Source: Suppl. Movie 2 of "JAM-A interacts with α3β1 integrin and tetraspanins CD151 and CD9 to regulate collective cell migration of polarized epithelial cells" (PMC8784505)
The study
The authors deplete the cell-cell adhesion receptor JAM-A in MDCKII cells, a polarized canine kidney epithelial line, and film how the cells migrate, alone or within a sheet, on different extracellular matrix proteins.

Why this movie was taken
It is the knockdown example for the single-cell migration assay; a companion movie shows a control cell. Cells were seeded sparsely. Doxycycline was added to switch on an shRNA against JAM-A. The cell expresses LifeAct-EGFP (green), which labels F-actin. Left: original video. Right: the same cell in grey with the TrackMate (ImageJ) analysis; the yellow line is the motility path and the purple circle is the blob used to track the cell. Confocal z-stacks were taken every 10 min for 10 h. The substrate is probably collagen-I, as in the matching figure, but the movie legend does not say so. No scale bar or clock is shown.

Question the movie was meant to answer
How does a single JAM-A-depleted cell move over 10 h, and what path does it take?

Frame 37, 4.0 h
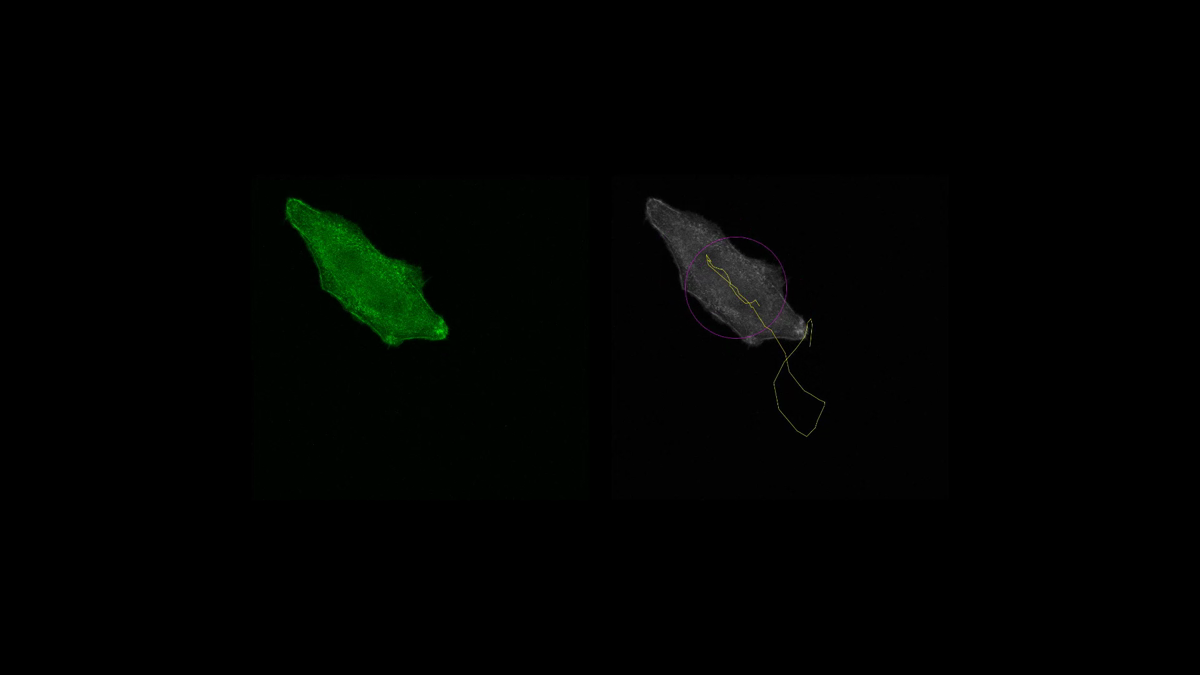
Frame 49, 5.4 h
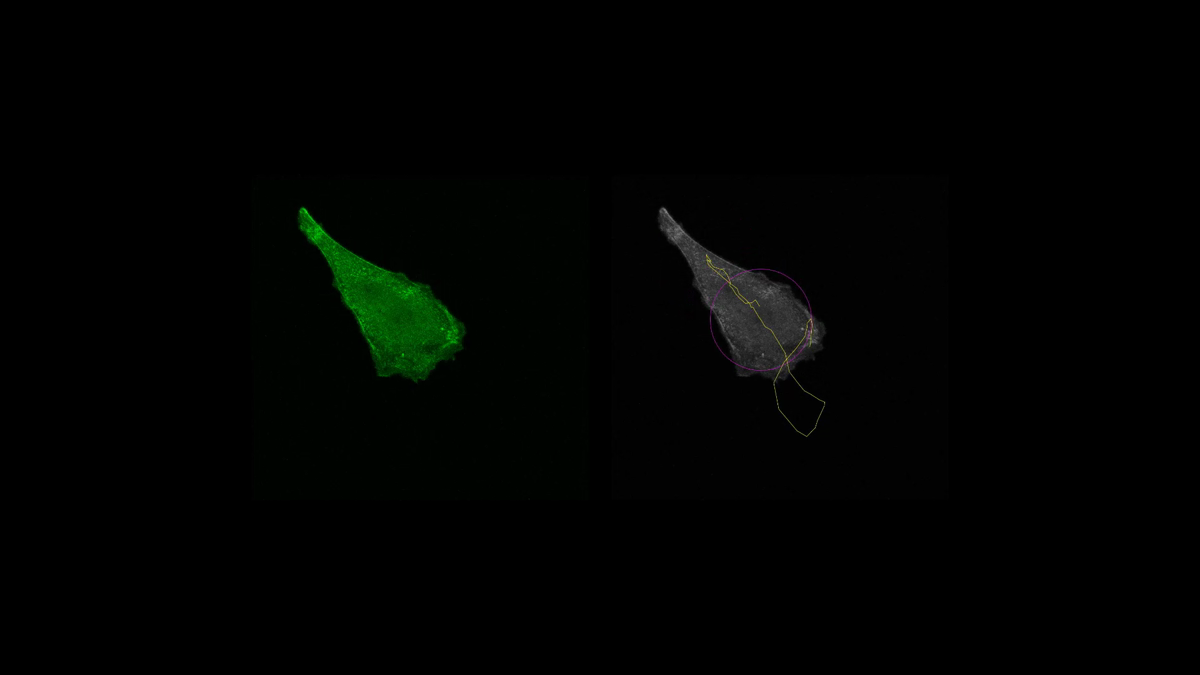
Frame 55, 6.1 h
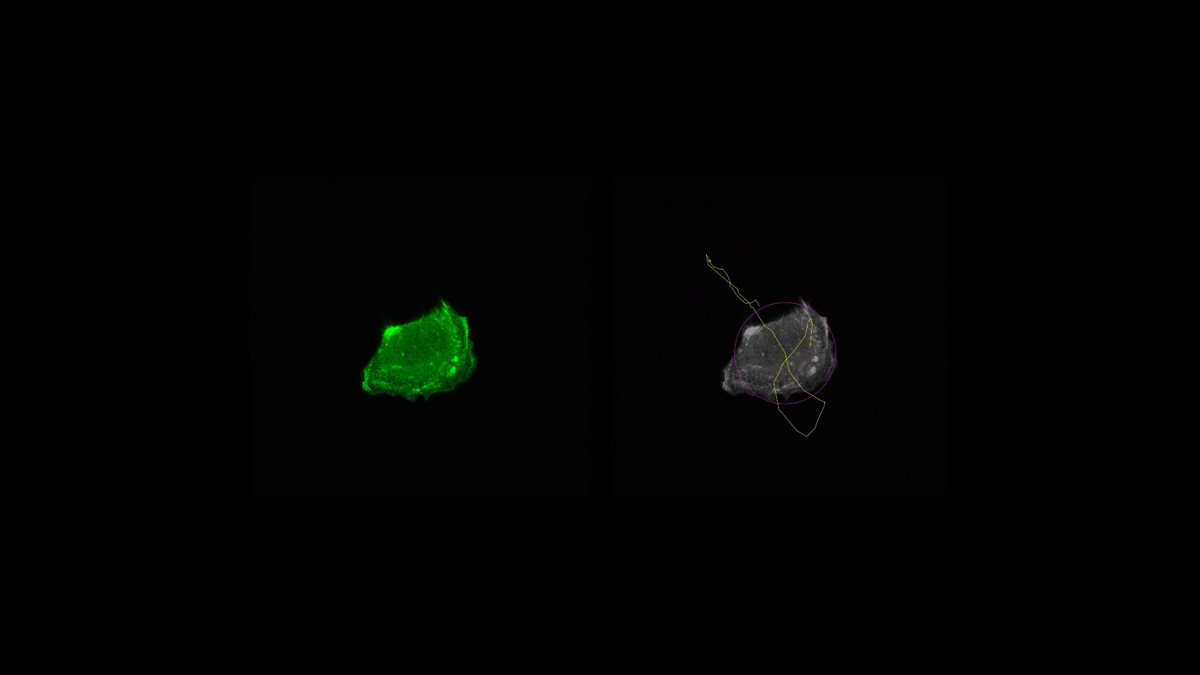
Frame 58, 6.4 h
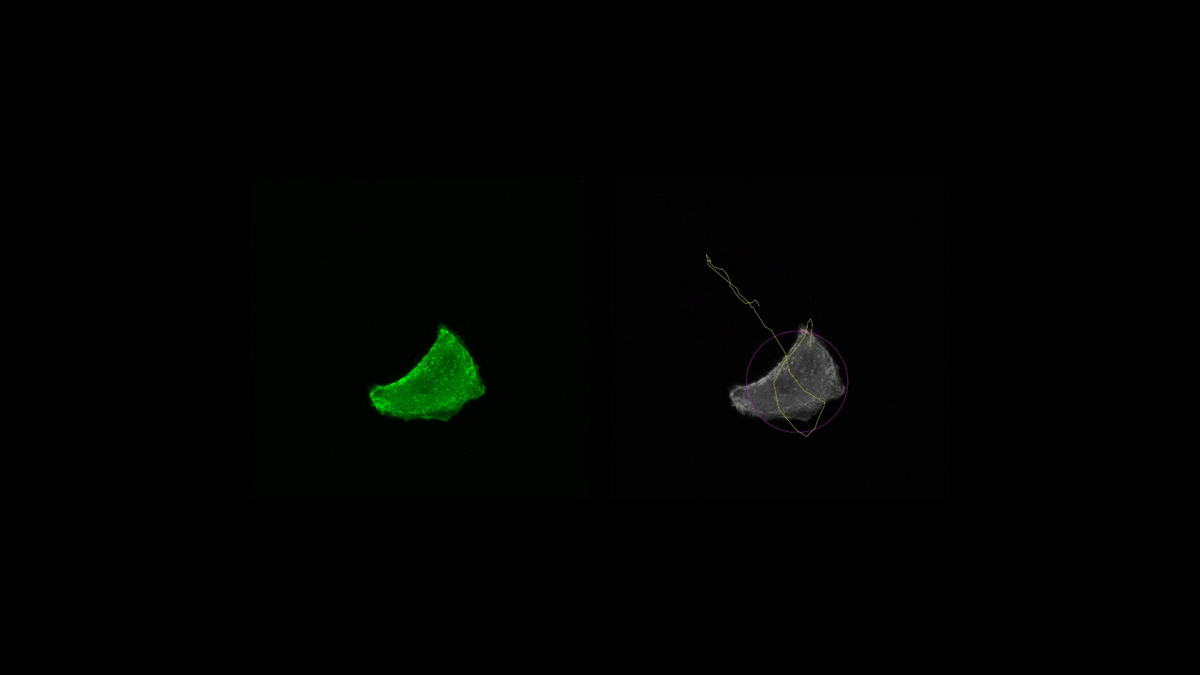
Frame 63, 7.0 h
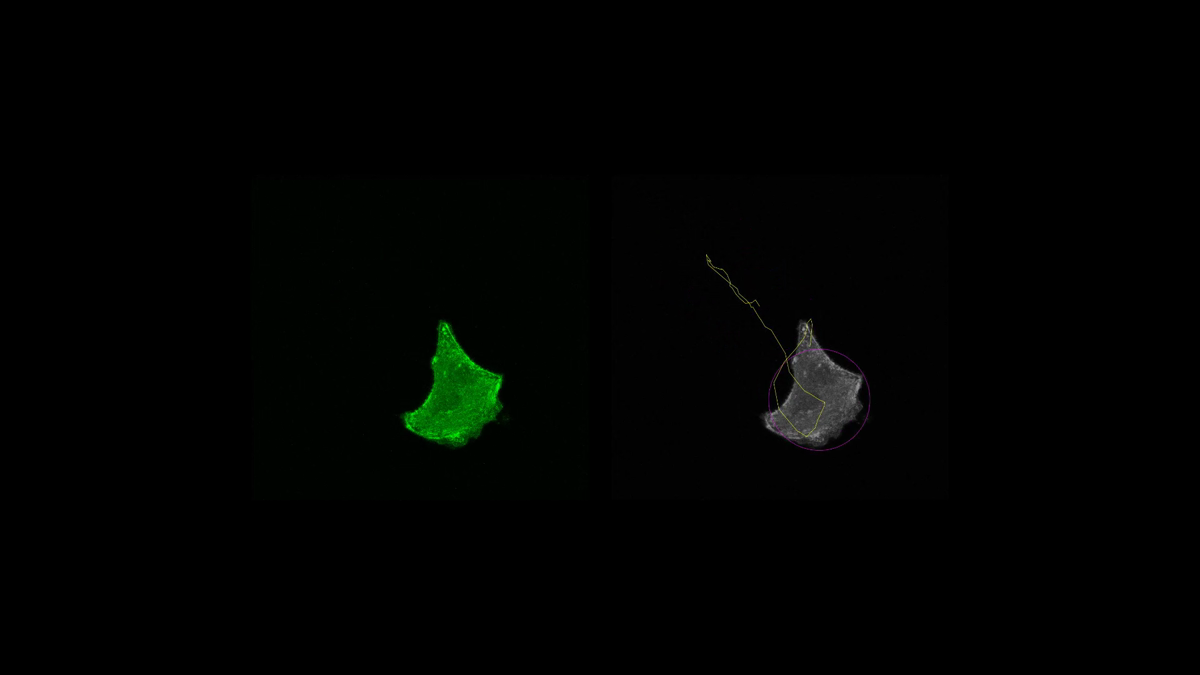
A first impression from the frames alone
The cell appears to reuse one matrix site as tail anchor, front focus and tail anchor again over about 5 h. Frames: the first tail withdraws to this spot by about 3.0 h and its dense F-actin knob stays there to 4.0 h. As ruffles advance past it, bright LifeAct foci remain at nearly the same place at 4.8-5.6 h. The corner that stops moving at 6.4 h lies close to it, and the later tail stays pinned near it until about 8.4 h, with small shifts of the tip. The earlier notes treat these as separate structures. Inference: a long-lived adhesion, a collagen irregularity or deposited matrix may pin the cell through opposite polarity states, so its looping path could partly be motion around one tether. Established: trailing adhesions normally disassemble when a front takes over or the body moves on. Limit: position is judged by eye, and continuity between 5.6 and 6.4 h is not resolved.

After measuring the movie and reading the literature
A crawling cell reuses one foothold for hours
In one filmed kidney cell, one actin-rich spot stayed within about 3 pixels of the same place for about 5.5 hours, first as tail anchor, then as a dot behind the new front, then as tail anchor again after one reversal, before it disappeared.

What cannot be tested comes first: this is one cell with an actin marker only, imaged every 10 min, with no adhesion or matrix label, no landmark to measure drift, and no second knockdown cell. The observation nevertheless holds.

After removing repeated frames, 60 images remain. I mapped local LifeAct peaks without choosing a site. One location, (442,329), recurs most in the whole movie: 19 of 60 images, next best 13. The kymograph shows its life. The first tail slides back and is held here as a dense knob, 2.9 to 4.4 h. The edge then grows past, leaving a discrete dot in 8 of 8 images, up to about 19 px inside the edge. After the far tail snaps back and the cell turns, the new trailing corner stops here, and its focus lies within about 3 px of the earlier positions until 8.4 h, in 10 of 14 images. Meanwhile the centroid has moved about 140 px. Shifting the last stage at random reproduces the front-to-tail match in 1.3% of offsets.

Several measurements go against a strong reading. The focus is undetected in two images (6.0-6.1 h), weak in two (7.4-7.6 h), and gone at 8.8 h while the cell still covers the place. First-to-last overlap alone is matched by 10% of shifts, and two other late tail foci have no persistent precursor. Reuse is not a habit: among foci whose place went from edge to interior and back, 1 of 12 here and 0 of 23 in the control were reused, and none at a stricter cut. Knob-to-dot is plain continuity, so there is a single true return. "Motion around one tether" is not supported; "one foothold reused through one polarity cycle, then lost" is.

The control cell barely travels, so it says little about JAM-A. The paper reports only speed for this assay and unchanged paxillin staining in knockout cells.

The cause is inferred: a long-lived integrin scaffold or a matrix patch. Both are known kinds. Integrin scaffolds lose and regain focal-adhesion proteins as cells retract and respread (PMC10920918), and MDCK cells lay matrix footprints that hold them on visited ground (PMC8257581). What remains new is one site followed through three roles for hours in one cell. Paxillin plus integrin imaging with matrix reflection in many reversing cells would decide it.

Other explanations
1. Fixed matrix feature or cell-deposited patch on which separate adhesions form in turn, about 22%. For: gap at f54-55; MDCK cells deposit fibronectin and laminin (PMC8257581). Against: focus lost at f79 although the place is covered. No matrix channel, untested.
2. Coincidence of a trailing corner with an old focus, about 20%. For: one return, 1 of 12 foci, first-to-last overlap 10% under shifts, windows chosen afterwards. Against: top site in an unbiased map; front-to-tail shift null 1.3%.
3. Artefact (drift, projection, repeated frames), about 3%: repeats removed; drift not measurable, but drift would have to cancel itself to hold the site.
4. Effect of JAM-A loss: cannot tell, one cell per condition; paxillin adhesions unchanged in knockout cells.

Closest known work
PMC10920918 (opened) is nearest: in C2C12 cells focal adhesions turn into retraction fibres or reticular adhesions on a stable αVβ5 scaffold and back into focal adhesions when the cell respreads over it. Same: a fixed site outlives retraction and is reused on respreading. Differs: molecular markers, minutes to about 2 h in the passages read, not MDCK. Left as new: one site followed through tail, behind-front and tail roles over about 5.5 h, in one cell, without markers.
PMC8257581 (opened): isolated MDCK cells leave fibronectin/laminin footprints and reverse at the edge of visited ground; no single site followed.
PMC4167701 (opened): filopodial adhesions overrun by lamellipodia mature in place; front only.
PMC10225744, PMC7614879 (search listing only): reticular adhesions; retraction fibres as shape memory.

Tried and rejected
Repeated frames as cause of persistence (removed). Chance focus density (expected nearest peak about 8 px). Whole-path tether (rejected). General reuse of footholds (rejected: 1 of 12 here, 0 of 23 control). Drift test: failed on an array mismatch, repeat uninformative. MOESM9: not comparable.

